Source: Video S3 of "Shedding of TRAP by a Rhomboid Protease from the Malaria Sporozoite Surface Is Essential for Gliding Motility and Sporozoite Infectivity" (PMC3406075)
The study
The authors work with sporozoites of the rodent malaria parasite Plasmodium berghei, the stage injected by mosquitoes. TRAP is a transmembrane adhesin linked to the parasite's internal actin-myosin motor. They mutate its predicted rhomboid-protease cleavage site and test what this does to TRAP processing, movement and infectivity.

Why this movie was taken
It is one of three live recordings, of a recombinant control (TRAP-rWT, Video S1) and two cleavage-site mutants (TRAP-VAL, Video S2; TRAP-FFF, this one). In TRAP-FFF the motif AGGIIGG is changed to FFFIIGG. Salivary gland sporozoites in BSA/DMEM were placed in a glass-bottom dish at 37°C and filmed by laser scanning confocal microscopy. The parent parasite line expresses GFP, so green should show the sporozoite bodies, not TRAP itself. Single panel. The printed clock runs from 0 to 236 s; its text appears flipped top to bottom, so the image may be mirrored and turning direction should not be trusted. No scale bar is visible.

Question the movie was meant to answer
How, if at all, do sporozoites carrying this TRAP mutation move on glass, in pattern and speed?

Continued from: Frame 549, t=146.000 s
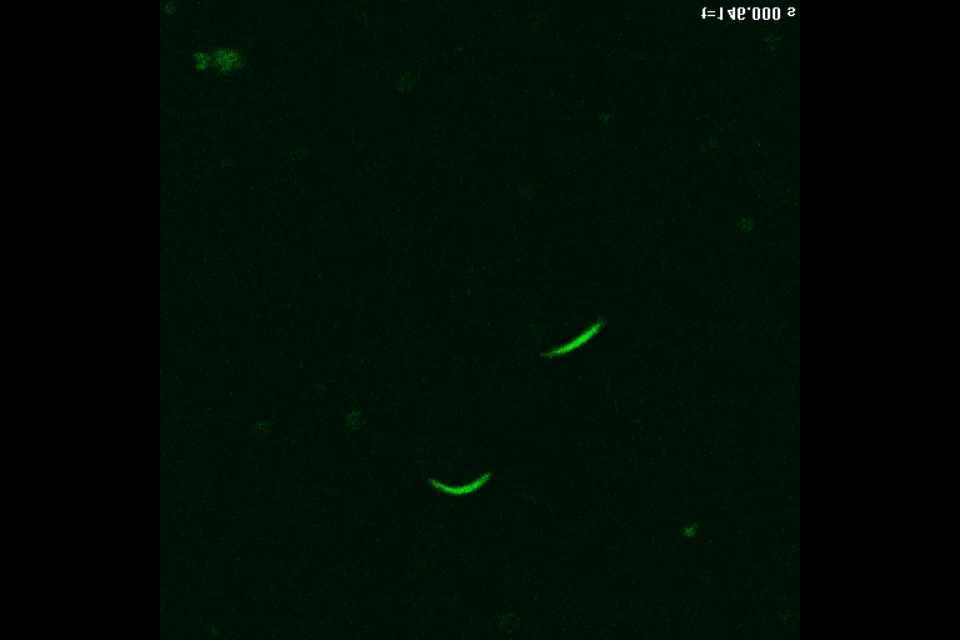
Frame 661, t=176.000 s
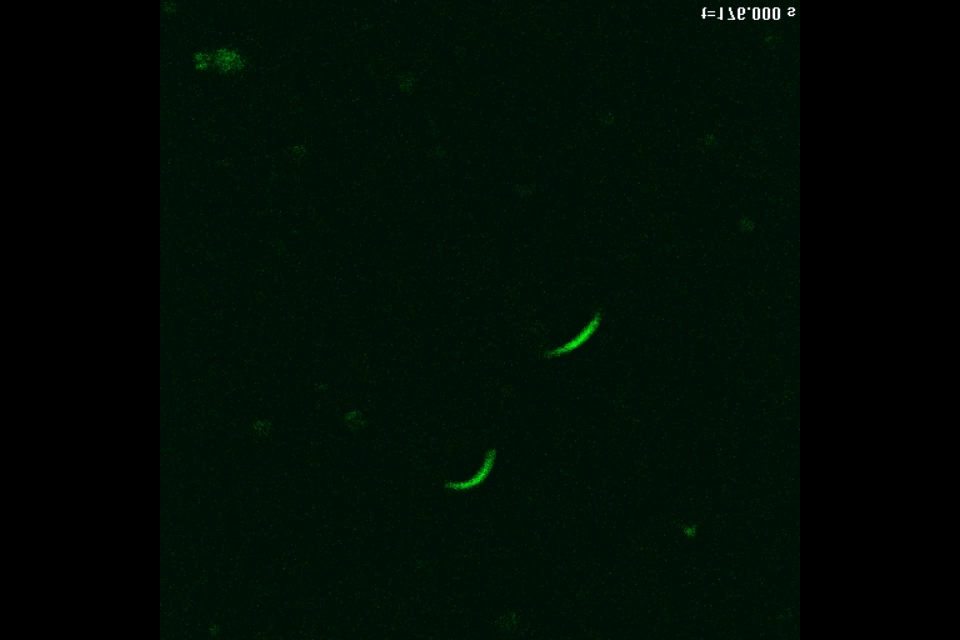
The lower TRAP-FFF sporozoite frees the rear that it was pivoting around and goes back from swinging to gliding. Until 170 s it only inches forward in small steps, its front gaining about a sixth of a body length in 24 s (roughly 0.07 µm/s on the assumed length). Its tail lags until about 168 s, having covered roughly half the front's distance, then makes up most of the gap in one small step by 170 s. From 170 to 176 s the front advances another sixth of a body length, about 0.3 µm/s, and the tail nearly matches it.

The hold therefore probably gives way gradually, then mostly at once, as mechanical tension or slow cleavage frees retained TRAP; a recovery in motor engagement could look alike. The body turns about 30°, close to what travel along its own curve predicts, though its middle still cuts inside the old arc.

The upper parasite makes no clear forward run. It turns by less than 10° and becomes slightly more curved, so it is either bending or rolling about contacts that still hold it in place.

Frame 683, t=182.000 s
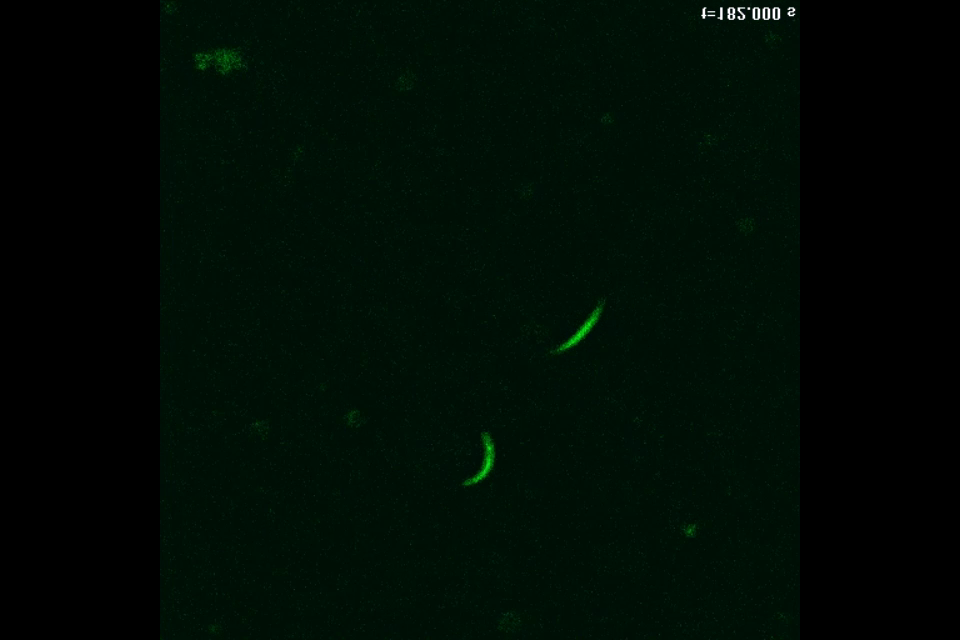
The lower TRAP-FFF sporozoite turns its freed rear into a short, well-coordinated glide, showing that release and traction can briefly balance. Over 6 s its head and tail each advance a little more than a quarter of a body length along the curve. On the assumed length, speed is about 0.5-0.6 µm/s, then 0.7-0.8 µm/s, falling to about 0.3-0.4 µm/s after 180 s. The body turns about 30° while keeping its crescent, so it now travels around its own arc rather than swinging on a rear anchor. Adhesions are probably detaching at the rear about as fast as the front engages new ones.

The upper parasite makes one small forward shift within its long stall: its far end advances about an eighth of a body length, nearly all of it after 178 s, and the trailing end slightly less. It also flattens a little as it shifts, as in its earlier run. Some traction has therefore probably returned, although rolling or tilt could exaggerate this.

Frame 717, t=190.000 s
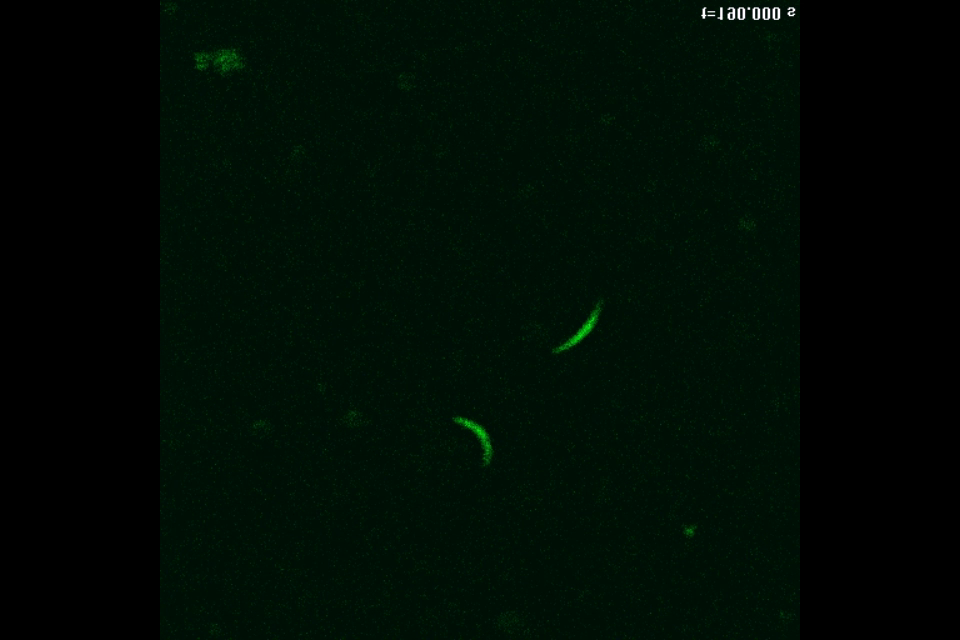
The lower TRAP-FFF sporozoite re-accelerates instead of stalling, and glides in wild-type fashion around its own arc. Its front advances at about 0.4 µm/s at first on the assumed length, then 0.6, and reaches roughly 1.1 µm/s between 186 and 188 s before easing to about 0.9. The tail lags slightly before 186 s, then matches the head, consistent with rear contacts giving way as force builds, after which new adhesions form in front as fast as old ones let go. Altogether it covers a little over half a body length and turns nearly 60°, about what its curvature predicts, so little force is lost to pivoting. It keeps its crescent throughout, which weakens the earlier suggestion that straightening goes with faster gliding.

The upper parasite's renewed traction does not become a run. It stays in place, so its contacts hold without driving it. The mutant can therefore circle normally for seconds, but probably cannot sustain the balance of grip and release reliably; variable motor engagement remains possible.

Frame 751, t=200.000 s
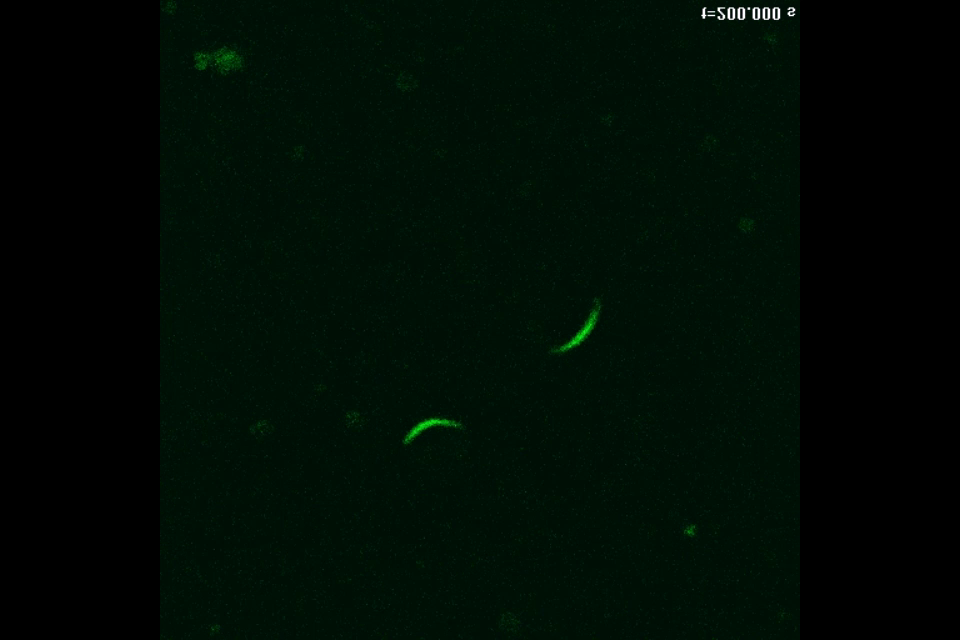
The lower TRAP-FFF sporozoite breaks out of a slower glide into its fastest run so far. Its front travels at about 0.5-0.6 µm/s on the assumed length, is still near 0.5 µm/s at 196 s, then reaches roughly 1.3 and finally 1.7 µm/s. The tail also accelerates after 196 s, but less than the front, so by 198 s the crescent is clearly flatter and its ends slightly farther apart, though it remains curved. In the last 2 s the whole body moves about a third of its length, the tail no slower than the head, and the curve deepens again. Retained rear adhesins probably resisted briefly before failing under the motor's pull. The tail hardly outruns the head afterwards, so any elastic recoil adds little and the motor probably supplies most of this speed.

This partly restores the link between acceleration and flattening that the previous glide had weakened. Altogether the parasite covers about 0.85 body length, turns about 70°, and its tail ends near the head's former position.

The upper parasite stays put, slightly more curved, still anchored without traction.

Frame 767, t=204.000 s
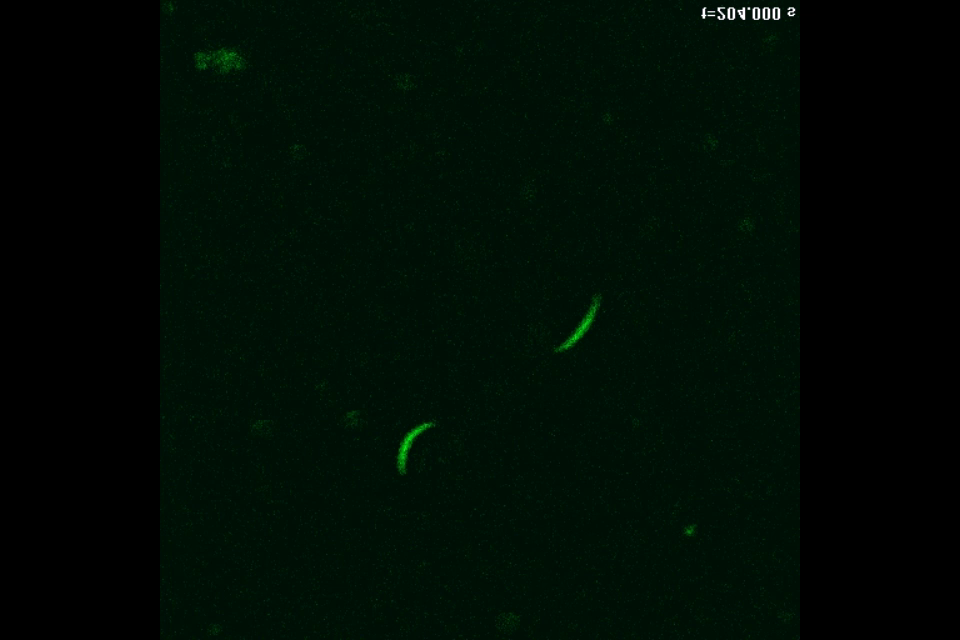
The lower TRAP-FFF sporozoite carries its fast glide through another 2 s before resistance returns. From 200 to 202 s, its head and tail each advance nearly a third of a body length, roughly 1.5-1.7 µm/s on the assumed length, while the crescent keeps its shape. Recoil of a strained rear cannot explain this, because the front moves almost as fast; the motor is probably driving the body while adhesions turn over quickly. By 204 s, the head has slowed to about 0.9 µm/s and the tail more, so rear drag may be rebuilding, though weaker motor engagement is also possible. The body turns about 40°, as travel along its own curve predicts.

The upper parasite abruptly flattens after 202 s: its front moves forward by about an eighth of a body length, its trailing end barely shifts, and its middle swings toward the concave side. The ends move apart by about a tenth, as unbending against a held rear should make them, so the motor may be pulling on the front again. The front tip was faint before, so a tilt of the body toward the glass could exaggerate this.

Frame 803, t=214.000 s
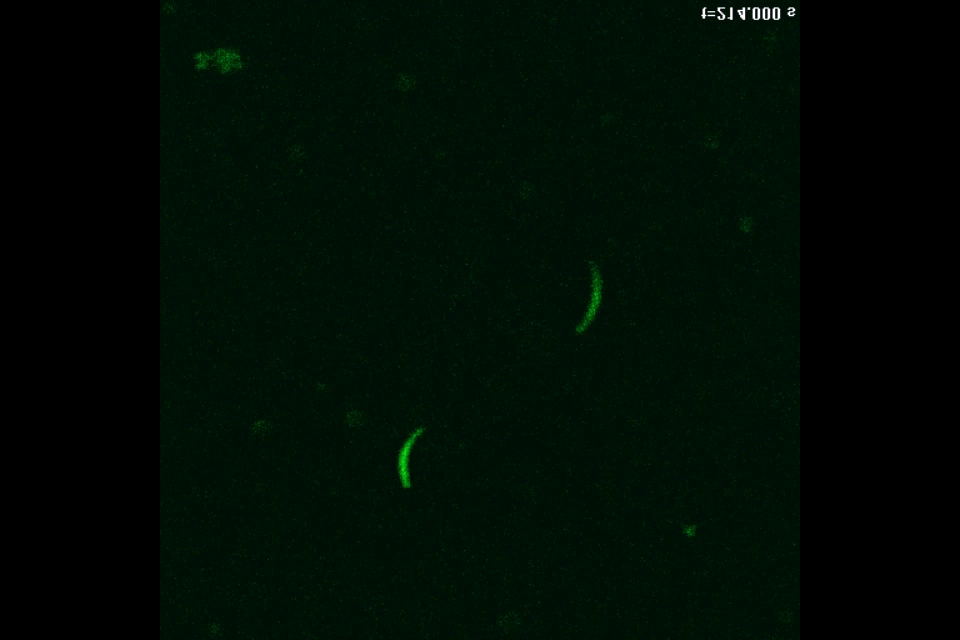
The upper TRAP-FFF sporozoite breaks its roughly two-minute stall and glides again, so its motor was intact and could still regain traction. Its front gains nearly half a body length in 10 s, about 0.5 µm/s on average on the assumed length, but in uneven steps. The tail lags until 206 s, then keeps pace, as if a rear hold gave way. The body turns a little over 20° along its curve, yet dims by about a quarter and stays faint at the front, so a slight lift out of focus does not by itself prevent traction.

The lower parasite slows again. Its front moves at 0.3-0.4 µm/s until 208 s, while the tail stays put for the first 2 s and only then follows. Front and tail afterwards advance together at about 0.2-0.3 µm/s, slower still after 212 s. Retained adhesins probably hold the rear briefly and then release it, without a fast rebound. The crescent deepens by 206 s and then flattens slightly, so the body bends only a little as the hold comes and goes.

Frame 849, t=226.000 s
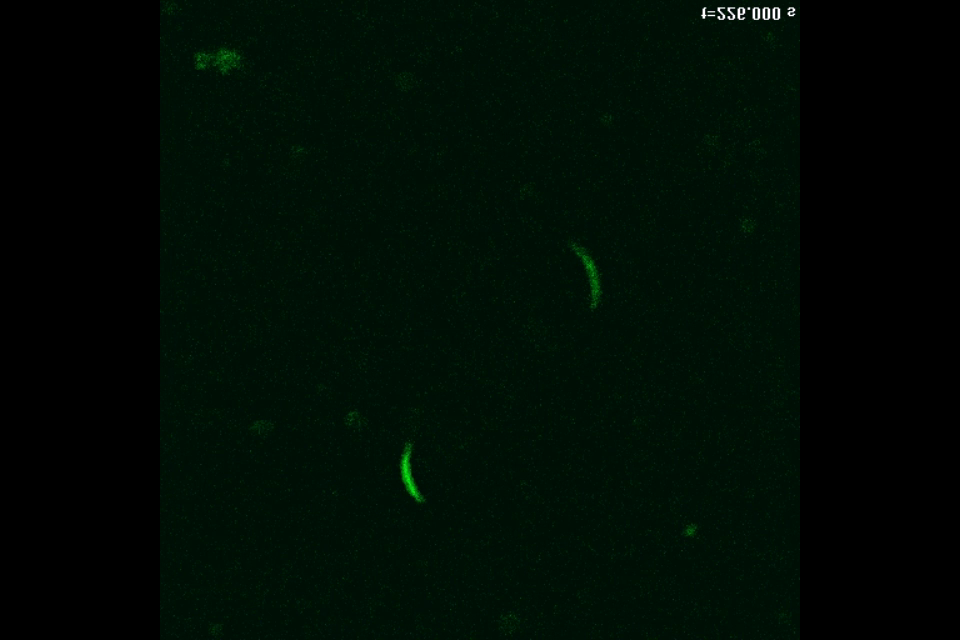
Both TRAP-FFF sporozoites now glide together at mostly slow, halting speeds, so motor traction persists but neither reaches another sustained fast run. The upper parasite advances about two fifths of a body length in 12 s. On the assumed length it makes a brief pull of about 0.8 µm/s until 216 s, drops to 0.2-0.4 µm/s, nearly pauses between 222 and 224 s, then picks up again to about 0.3 µm/s. Its tail moves about as far as the head and the body turns a little over 30° along its curve, so no rear anchor need explain the pauses; resistance along the body or intermittent motor engagement could. Its front remains faint, yet it progresses, further separating weak focus from lost traction.

The lower parasite recovers briefly from its slowdown, moving at 0.4-0.5 µm/s until 218 s. It then creeps at under 0.2 µm/s and almost stops between 222 and 224 s before a small step. Its body covers a little over a quarter of its length in all, the tail at least as far as the head, so a held rear is not an obvious brake here. Its crescent flattens and looks slightly shorter, so some tilt is likely. It too turns along its own curve, by about 25°, so slow movement need not involve pivoting.

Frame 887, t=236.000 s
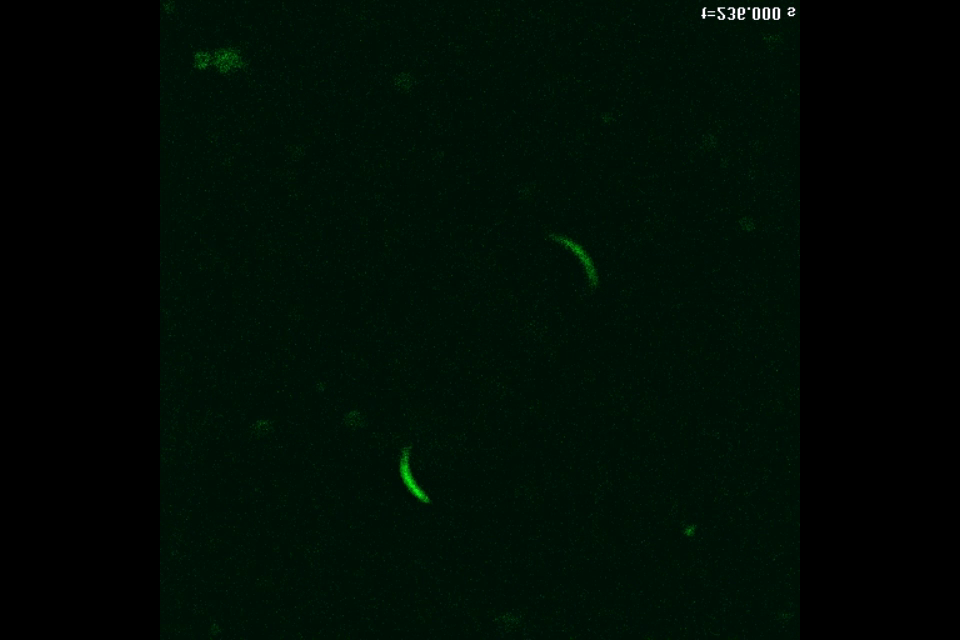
The upper TRAP-FFF sporozoite keeps gliding in short pulls, while the lower one nearly stalls again. The upper parasite's front gains about a third of a body length in 10 s, at roughly 0.4-0.6 µm/s on the assumed length until 230 s; it then almost stops for 2 s and resumes at about 0.3 µm/s. Its tail pauses and restarts nearly in step, and the body turns a little over 20° along its curve. Resistance or motor engagement therefore probably changes along the whole body rather than at a rear anchor.

The lower parasite's front creeps about a tenth of a body length, and its tail slightly less, so the rear loading suggested earlier leads to no snap forward here.

Overall, these two mutants glide along curved paths, mostly well below typical wild-type speed, with pauses and brief fast runs. Slow, variable adhesin release fits this best, but linking it to cleavage requires the control movie and TRAP processing data.

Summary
These sporozoites glide because an internal actin-myosin motor pulls on surface adhesins such as TRAP, which must grip in front and let go behind. Rhomboid cleavage is thought to help that release. Both TRAP-FFF parasites moved head-first along their curved bodies, but unevenly. Speeds assume a 10–12 µm body.

The lower parasite mostly crept at 0.1–0.3 µm/s, with brief runs at 32–34 s, 66–68 s and 82–94 s. It stopped almost completely at 114–122 s, pivoted around its rear until about 146 s, then glided again from about 170 s. At 198–202 s it reached about 1.7 µm/s, before slowing to a near-stall. It took about 190 s to complete its first loop.

The upper parasite crept, ran at about 1.3 µm/s at 66–70 s, stalled with little progress from about 76 to 202 s, and then resumed halting gliding along its arc. Slow, variable adhesin release probably explains this, but intermittent motor engagement could too.

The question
The movie answers this largely for these two parasites. TRAP-FFF sporozoites can still glide on glass in curved, roughly circular paths, but slowly and in stops and starts. The lower one turns through a full loop between 0 and 190 s, averaging about 0.2 µm/s and ending about a third of a body length from its start. The frames at 0, 66, 124 and 190 s show this; the upper parasite barely shifts between 124 and 190 s. In the control movie (TRAP-rWT, Video S1), isolated sporozoites move at a median of about 0.9 µm/s when scaled to the same body length, and one turns about 290° in 30 s. They exceed 0.7 µm/s in about 60% of 2 s steps, against about 6% for these mutants. The two parasites in the TRAP-VAL movie (Video S2) are similarly slow, with a median of about 0.2 µm/s. Brief TRAP-FFF runs at 66–70 s and 198–202 s reach the 1–2 µm/s typical of gliding on glass (PMC12884444), so the motor still works.

With only two parasites and no scale bar, absolute speed and the fraction moving in the population remain uncertain. GFP does not report TRAP cleavage, so the cause is not shown.

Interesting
1. The lower parasite became almost straight at 88 s with its rear held, and flattened again at 198 s just before its fastest run. A stuck rear may bend the body until contacts break. In wild type, traction is strongest at the rear, and a fall in peak force precedes a burst of speed (PMC12884444). The straightening is clear; stored elastic energy is doubtful, because the tail hardly outran the head at 198–200 s. Traction-force or interference-reflection imaging at high frame rate, compared with TRAP-rWT, would test it.

2. The upper parasite stayed anchored with faint tips for about two minutes, then regained traction without sharp focus returning. A few contacts may hold a partly tilted body without driving it. The stall is clear; the tilt is uncertain. Fast z-stacks or TIRF with surface-labelled TRAP would show contact area and whether adhesin accumulates.

3. Both parasites turned in the same sense, even through slow phases and stalls. Most control sporozoites in Video S1 turned that way too, though at least one fast glider circled the opposite way. Sporozoites are known to circle mainly in one direction on flat supports (PMC12884444). Handedness therefore probably comes from the body's built-in asymmetry rather than TRAP release, but two mutants make this weak, and possible mirroring hides the true direction. Scoring many mutants and controls with known image orientation would test it.

